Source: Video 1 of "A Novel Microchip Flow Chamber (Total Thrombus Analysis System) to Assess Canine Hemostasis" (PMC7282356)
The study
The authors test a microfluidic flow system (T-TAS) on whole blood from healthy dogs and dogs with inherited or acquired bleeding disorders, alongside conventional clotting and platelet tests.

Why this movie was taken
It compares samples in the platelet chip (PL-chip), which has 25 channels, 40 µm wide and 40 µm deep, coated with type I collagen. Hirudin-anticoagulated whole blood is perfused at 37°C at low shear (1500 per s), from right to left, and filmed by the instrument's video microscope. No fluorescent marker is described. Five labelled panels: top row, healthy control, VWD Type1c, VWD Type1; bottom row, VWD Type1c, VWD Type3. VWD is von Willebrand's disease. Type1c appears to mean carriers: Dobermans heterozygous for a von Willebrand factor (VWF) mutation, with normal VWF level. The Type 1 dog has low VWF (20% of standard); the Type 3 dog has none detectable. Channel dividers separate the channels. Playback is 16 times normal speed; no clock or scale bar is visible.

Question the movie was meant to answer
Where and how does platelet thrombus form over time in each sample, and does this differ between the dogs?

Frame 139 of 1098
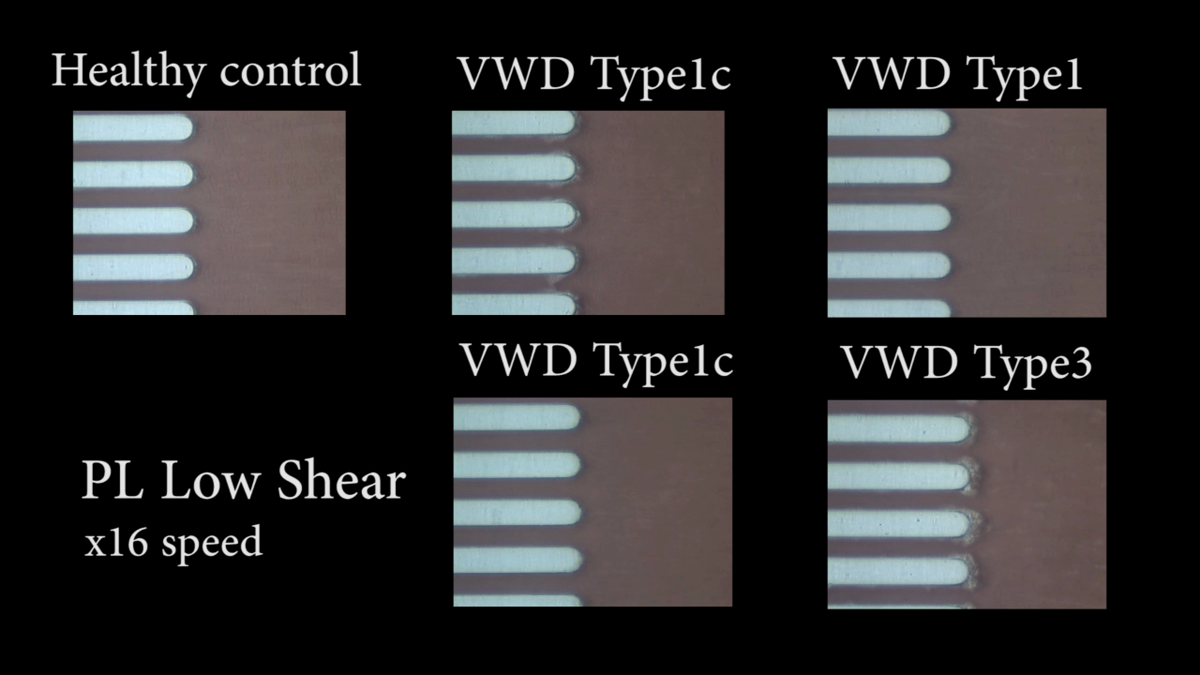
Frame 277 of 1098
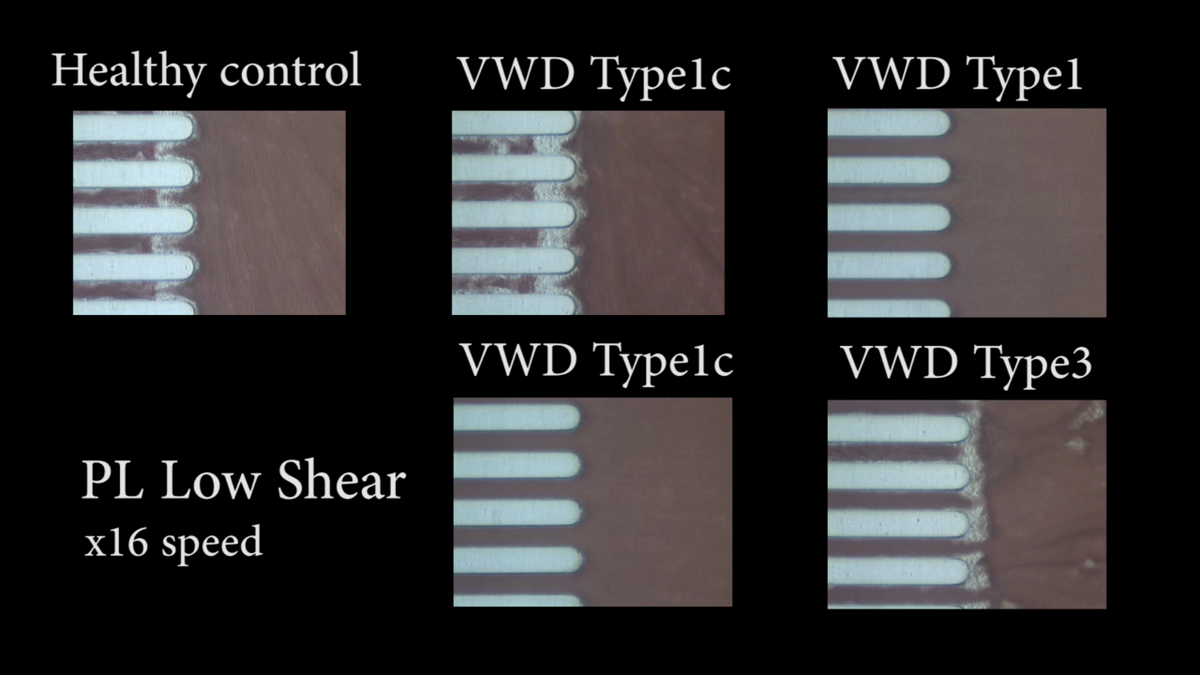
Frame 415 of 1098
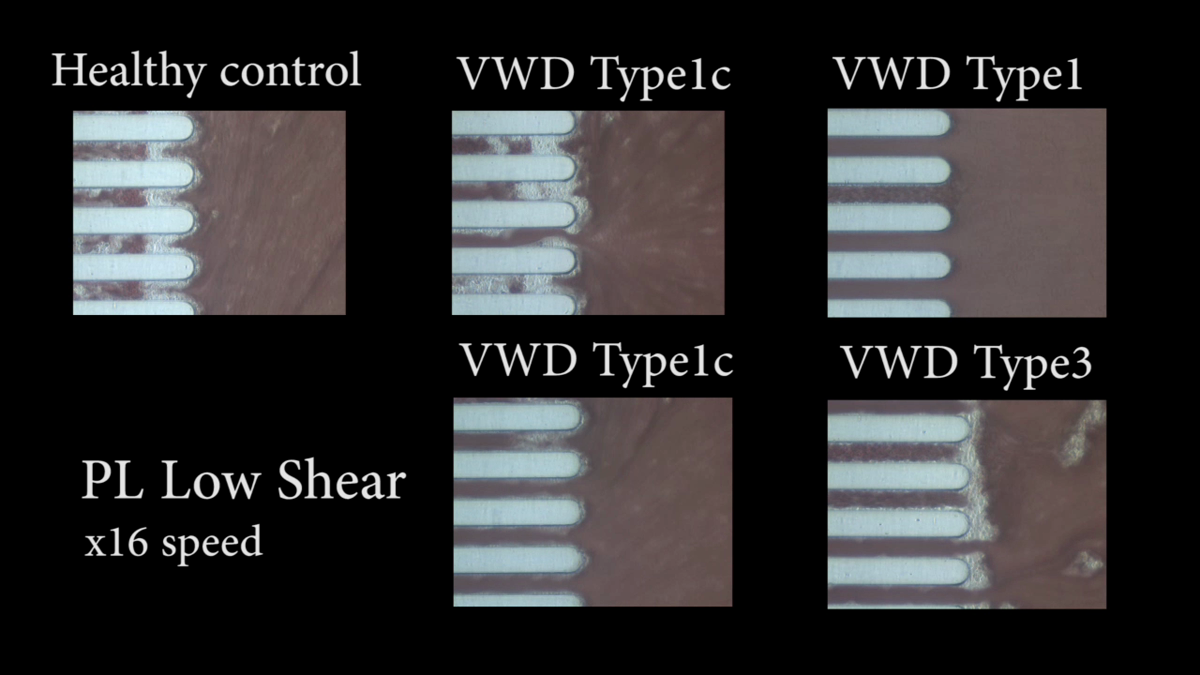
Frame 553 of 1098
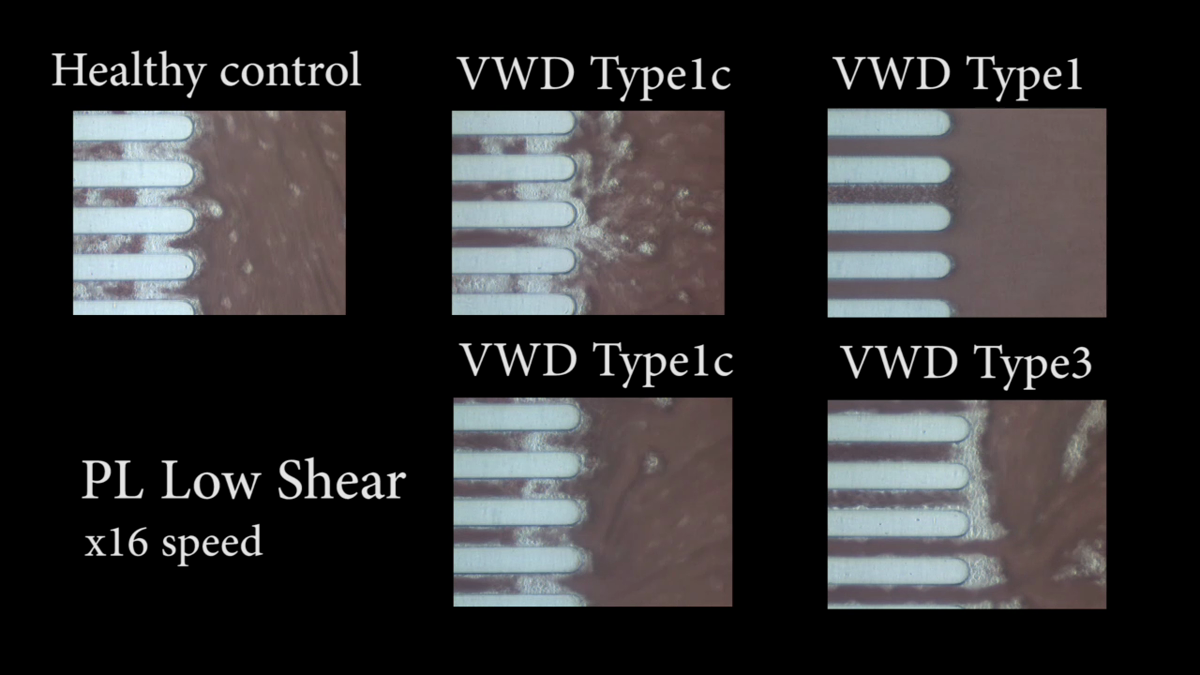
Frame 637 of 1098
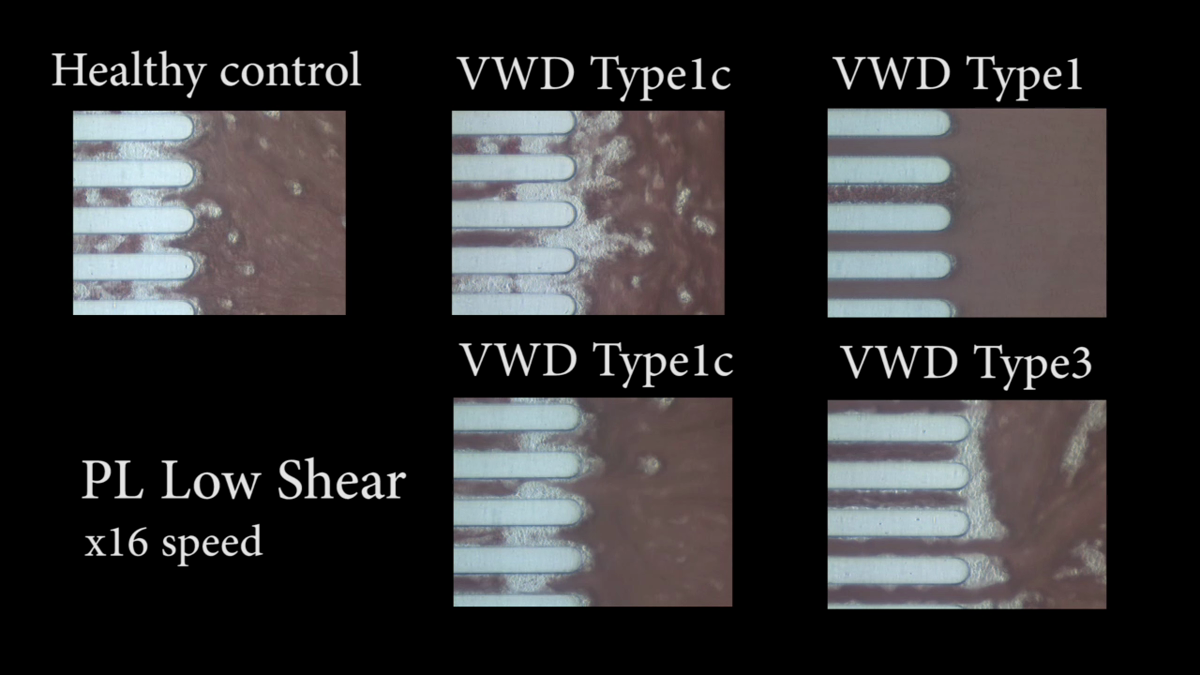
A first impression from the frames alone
Without detectable VWF, platelets aggregate early and heavily, but growth stops sharply at the channel mouth. Seen: caps form on the divider ends by about frames 94-139, before the control shows any deposit, and grow into large upstream masses. The channel walls only tens of micrometres downstream keep thin deposits throughout. Known: VWF-GPIb capture matters most at high shear, while α2β1, GPVI and fibrinogen can support adhesion at low shear. Inference: the step from slow blood at the divider ends to fast blood in the lanes may act as a built-in shear titration, so the chip would show a spatial limit for VWF-independent adhesion rather than a simple reduction in thrombus. This could make thrombus location more informative than total area or occlusion pressure.

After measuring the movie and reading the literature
Without VWF, clots form before the channels
In blood from one dog lacking von Willebrand factor, platelets built thick caps on the tips of the channel dividers long before they lined the channel walls, whereas in healthy blood tips and walls started together and the channels then filled; the source paper already describes most of this.

In this chip the Type 3 dog, with no detectable VWF, builds thick platelet caps on the divider tips while its lanes stay nearly bare. All 4 visible tips carried thick caps by frames 123-179; lane mouths followed at 223-581. In the control, lane mouths filled at 195-203 and thick caps came only at 441-575. Video 2, at 2000 per s, repeats it: 4 of 4 Type 3 caps by 265, lanes at 647 or later. It appears to be the same dog, so the count is one animal, two runs.

Rechecking narrowed my own reading. Very close to the tips, control and carrier blood also lays down a thin rim first or at about the same time as the lanes. The tips are therefore favoured in every such sample. What is particular to Type 3 is that the tips go on thickening while the lanes lag by hundreds of frames. Carrier b in Video 2 shows a mixed order, and the Type 1 dog gives too little deposit to settle the matter: 1 of 3 tips in Video 2, and in Video 1 a stalled lane that crosses threshold before any tip.

Three parts of the first account need correcting. The field was moved at frames 639-643, taking out of view lanes whose mouths had been bridged, 2 of the 3 fully visible. Growth does not stop sharply: 3 of 3 later lanes narrowed to about half their width. And although Type 3 is the earliest of five panels in both movies, dogs with normal VWF vary widely among themselves, so early onset cannot be put down to VWF.

Shear is a plausible cause but untested. A simplified flow calculation, with an assumed upstream depth, puts floor shear ahead of a tip at about a quarter of the lane value, and Type 3 lanes narrowed less at the higher flow, in single runs. The authors' explanation, unstable thrombus, is not excluded. Nor is a reactive or aggregate-containing sample, suggested by the early AR-chip pressure jump and by Type 3 outpacing Type 1. A published study found VWF level tracked coverage at all shear rates, which cautions against a clean low-shear exemption.

The location itself is in the source paper, in text and Figure 4B. Figures 3 and 6 add no location data. What remains is the tip-to-lane delay and the bridged mouths. VWF add-back in several Type 3 dogs, scored over a wide flow range, would decide.

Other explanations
(a) Unstable or poorly cross-linked thrombus in lanes, the authors' reading: about 25%. Not separable from poor capture here, as small losses cannot be resolved.
(b) Pre-activated platelets or circulating aggregates in the Type 3 sample, caught on blunt tips: about 20% as main cause, perhaps 40% as a contributor to early, heavy caps. For: earliest of five panels in both movies; heavier than Type 1 despite less VWF; Fig. 4A AR-chip pressure jumps to about 15 kPa near 1 min at high shear in the Type 3 dog. Against: caps on all tips within 50 frames of each other at 1500 per s (65-115); but 67-211 in Video 2.
(c) Bridged mouths starving lanes: 2 of 3 lanes before the move only; 0 of 3 after it and 0 of 3 in Video 2. Under 5% as full cause.
(d) Uneven collagen: cannot be tested; both zones take deposit in other panels. Under 5%.
(e) Splice or display artefact: the 639-643 jump is a field move; the caps precede it and repeat in Video 2. Rejected for the caps; it does break comparison of the same lanes before and after.

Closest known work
Nearest: PMC7282356 (opened, source): same runs, same location pattern; differs in explaining it by stability and giving no timing. What is left as new is only the tip-to-lane delay and the bridged mouths, in one dog. PMC3552855 (opened): type I collagen at 150-1500 per s, human; says VWF is needed at arterial shear while platelets can bind collagen and fibrinogen at venous shear, but found VWF level correlated with coverage at ALL rates, which speaks against a clean low-shear exemption; straight channels, no inlet map. PMC10709842 (opened): rVWF add-back in human type 1 VWD blood, T-TAS included; no inlet map in passages read. PMC11885686 (opened): T-TAS review citing VWD studies (Daidone 2016, Nogami 2016, Ogiwara 2015, Agren 2017) that I did not read. PMC3806794 (abstract only): aggregation at a stenosis under shear gradients.

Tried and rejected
Rejected: my own first claim that the order is simply reversed (a zone nearer the tips shows rims first or together in control and carriers; visible); a sharp permanent stop at the mouth; the 637-643 change as unblocking (field move); bridged mouths as the full explanation; early onset as a VWF effect, since dogs with normal VWF differ from each other by up to 206 frames in first tip deposit at 1500 per s. The Type 1 panel has one lane that crosses threshold at 381 before any tip: it is a lane of granular, apparently stalled blood, counted here as a result against tip-first order in Type 1. Searches found no tip-against-lane map in VWD.

